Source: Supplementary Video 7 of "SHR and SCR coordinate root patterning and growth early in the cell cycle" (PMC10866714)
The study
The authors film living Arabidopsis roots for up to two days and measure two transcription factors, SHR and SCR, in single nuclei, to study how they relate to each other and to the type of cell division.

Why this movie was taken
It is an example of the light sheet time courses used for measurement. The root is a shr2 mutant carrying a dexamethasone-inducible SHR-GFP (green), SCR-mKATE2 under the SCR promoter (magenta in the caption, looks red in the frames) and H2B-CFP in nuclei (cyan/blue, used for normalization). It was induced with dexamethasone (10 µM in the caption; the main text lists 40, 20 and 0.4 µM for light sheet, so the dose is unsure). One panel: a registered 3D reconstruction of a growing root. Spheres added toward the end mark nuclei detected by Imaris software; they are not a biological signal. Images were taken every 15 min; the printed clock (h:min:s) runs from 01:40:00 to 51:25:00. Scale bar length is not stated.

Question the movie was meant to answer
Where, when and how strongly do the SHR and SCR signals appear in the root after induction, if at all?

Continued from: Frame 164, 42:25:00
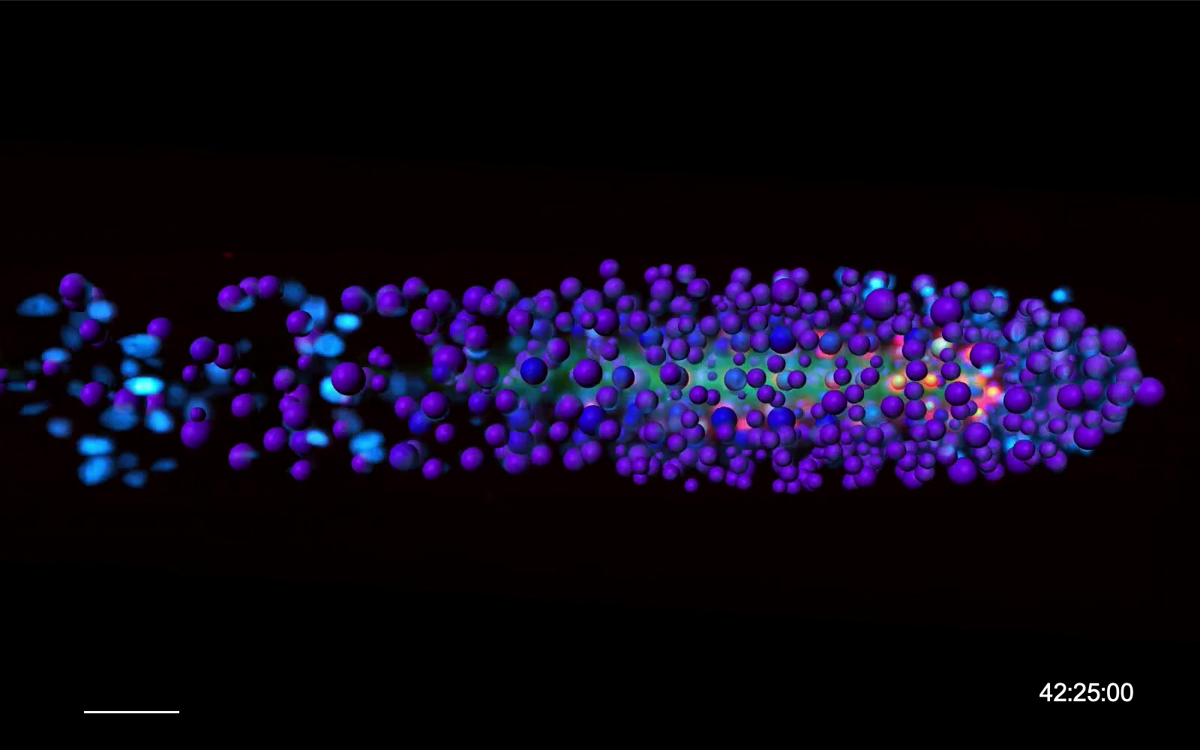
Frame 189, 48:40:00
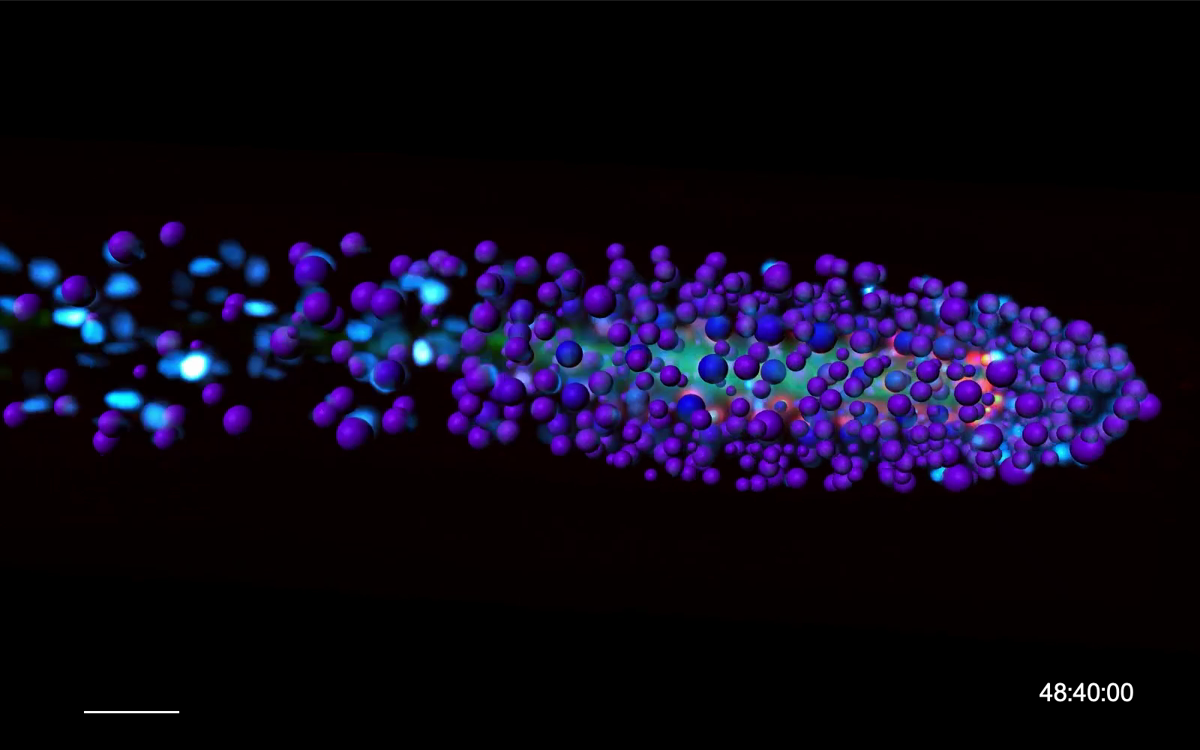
The root still maintains the restored SHR-SCR circuit, but its strength can no longer be judged. SHR-GFP fills the meristem stele throughout. SCR-mKATE2 persists near the niche and along the flanks of the stele, although less of the niche cluster shows between the spheres by 48 h 40 min. That could reflect falling SCR or simply more overlay. Faint SHR-GFP extends along the elongating stele, fitting carry-over by growth, though local synthesis remains possible.

Elongation keeps carrying nuclei shootward. The external red speck now moves at a nearly steady pace before leaving view by 46 h 40 min, so my suggestion that it rides on the root is less certain; material left behind by the tip would do the same.

The root axis gradually tilts relative to the tip, probably through unequal flank elongation, root movement or imperfect alignment. Bright cap nuclei appear between about 45 and 47 h and then lose prominence, but shedding cannot be confirmed. No formative division is resolved.

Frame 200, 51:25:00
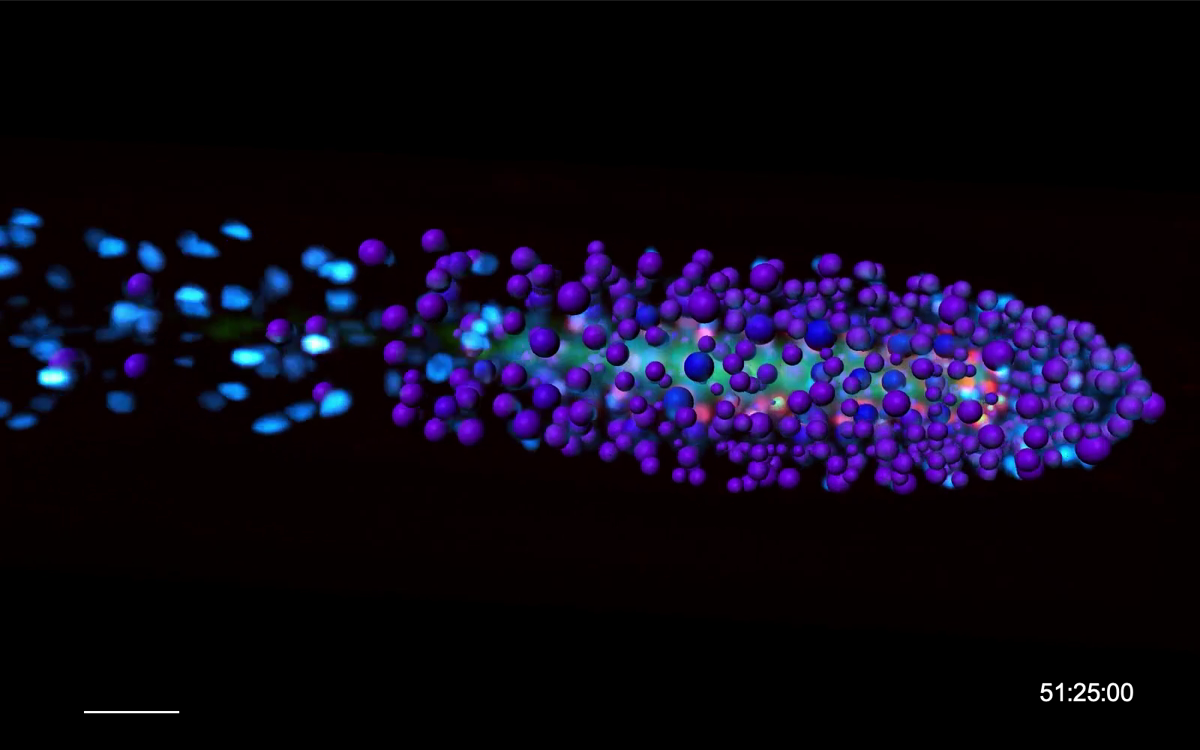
The root ends the recording with its restored SHR-SCR response still in place and growth continuing. SHR-GFP fills the meristem stele, while SCR-mKATE2 remains in nuclei around the stem cell niche and along the stele's flanks. The niche cluster shows again between the spheres at 51 h 25 min, which makes my earlier alternative of falling SCR less likely, though its level still cannot be measured by eye.

A faint SHR-GFP patch in the elongating stele moves shootward with nearby nuclei, most clearly after about 50 h 25 min. This supports SHR being carried along by cells made in the meristem, although some could be synthesized locally.

One bright nucleus there overlaps a neighbour, advances unevenly and dims as they separate, so its peak brightness probably includes summed H2B-CFP rather than only a chromatin change. Fewer elongating-zone nuclei carry spheres, which reflects detection, not cell loss.

Spheres and overlap hide the tissue layers here, but the last median section of the same image series shows an inner SCR-positive file next to the stele, an outer ground tissue file with little SCR, and the epidermis beyond. The restored circuit has thus been followed by a second ground tissue layer.

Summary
In wild-type roots, SHR made in the stele moves outward and activates SCR; together they promote formative division of the ground tissue (PMC7768756). The shr2 root began without detectable SHR-GFP or SCR-mKATE2, yet it grew and divided: H2B-CFP shows several file-lengthening mitoses, one with daughters by 5 h 55 min. Expansion carried nuclei shootward, farthest in the elongating region, and slowed by about a third after about 22 h.

After dexamethasone, both proteins emerged in this view at about 10 h 40 min to 12 h. Median sections of the same image series (the paper's Video 8) show that SHR was already in the stele by about 7 h, hidden here by overlying H2B-CFP, and that SCR followed roughly five hours later. SCR filled nuclei near the stem cell niche and along both flanks by 18 h 40 min, levelled off at the niche by about 30 h and then slipped slightly, while shootward files kept gaining. SHR rose until about 36 h, then held. Both persisted to 51 h 25 min, beneath detection spheres from 40 h 10 min. The sections also show formative divisions from about 22 h and a second ground tissue layer. SHR movement and feedback were not directly shown. The root cap apparently shed cells.

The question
Where is fairly clear: SHR-GFP fills the meristem stele, while SCR-mKATE2 marks nuclei around the niche and in probable ground tissue, fading shootward.

When depends on the view. The projection makes both appear together; the sections put SHR first. The printed clock also counts 17 repeated images as 15 min each, and one leap after 26 h 25 min probably hides over an hour, so times are approximate.

How strongly is answered only in relative terms, because saturation, overlapping depths and later spheres prevent absolute measurement by eye. How much SHR each SCR-positive nucleus holds cannot be read here, nor can formative division be seen without the sections.

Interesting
1. SCR became visible about five hours after SHR. SHR may need to move and reach a working level, SCR may need its own feedback to rise, or mKATE2 may mature slowly. In another SHR-inducible system SCR expression was significant by 3 h (cited in PMC4946880). I am confident of the order, less of the interval. A SCR transcriptional reporter with a fast-maturing fluorophore would separate these.

2. SCR nuclei kept their signal as they moved shootward, yet in the sections outer ground tissue daughters lost SCR while inner ones kept it. Distance from the SHR supply may decide which daughter sustains SCR. This is likely but untested here. Photoconvertible SCR tracked in sister nuclei could distinguish turnover from new synthesis.

3. Some elongating-region nuclei lagged, changed shape or passed neighbours, beginning before visible induction. Nuclei probably move within lengthening cells, independently of SHR. I am moderately confident, because overlapping depths can mimic this. Plasma membrane and nuclear markers would test it, with actin inhibition or myosin mutants, controlling for growth changes.

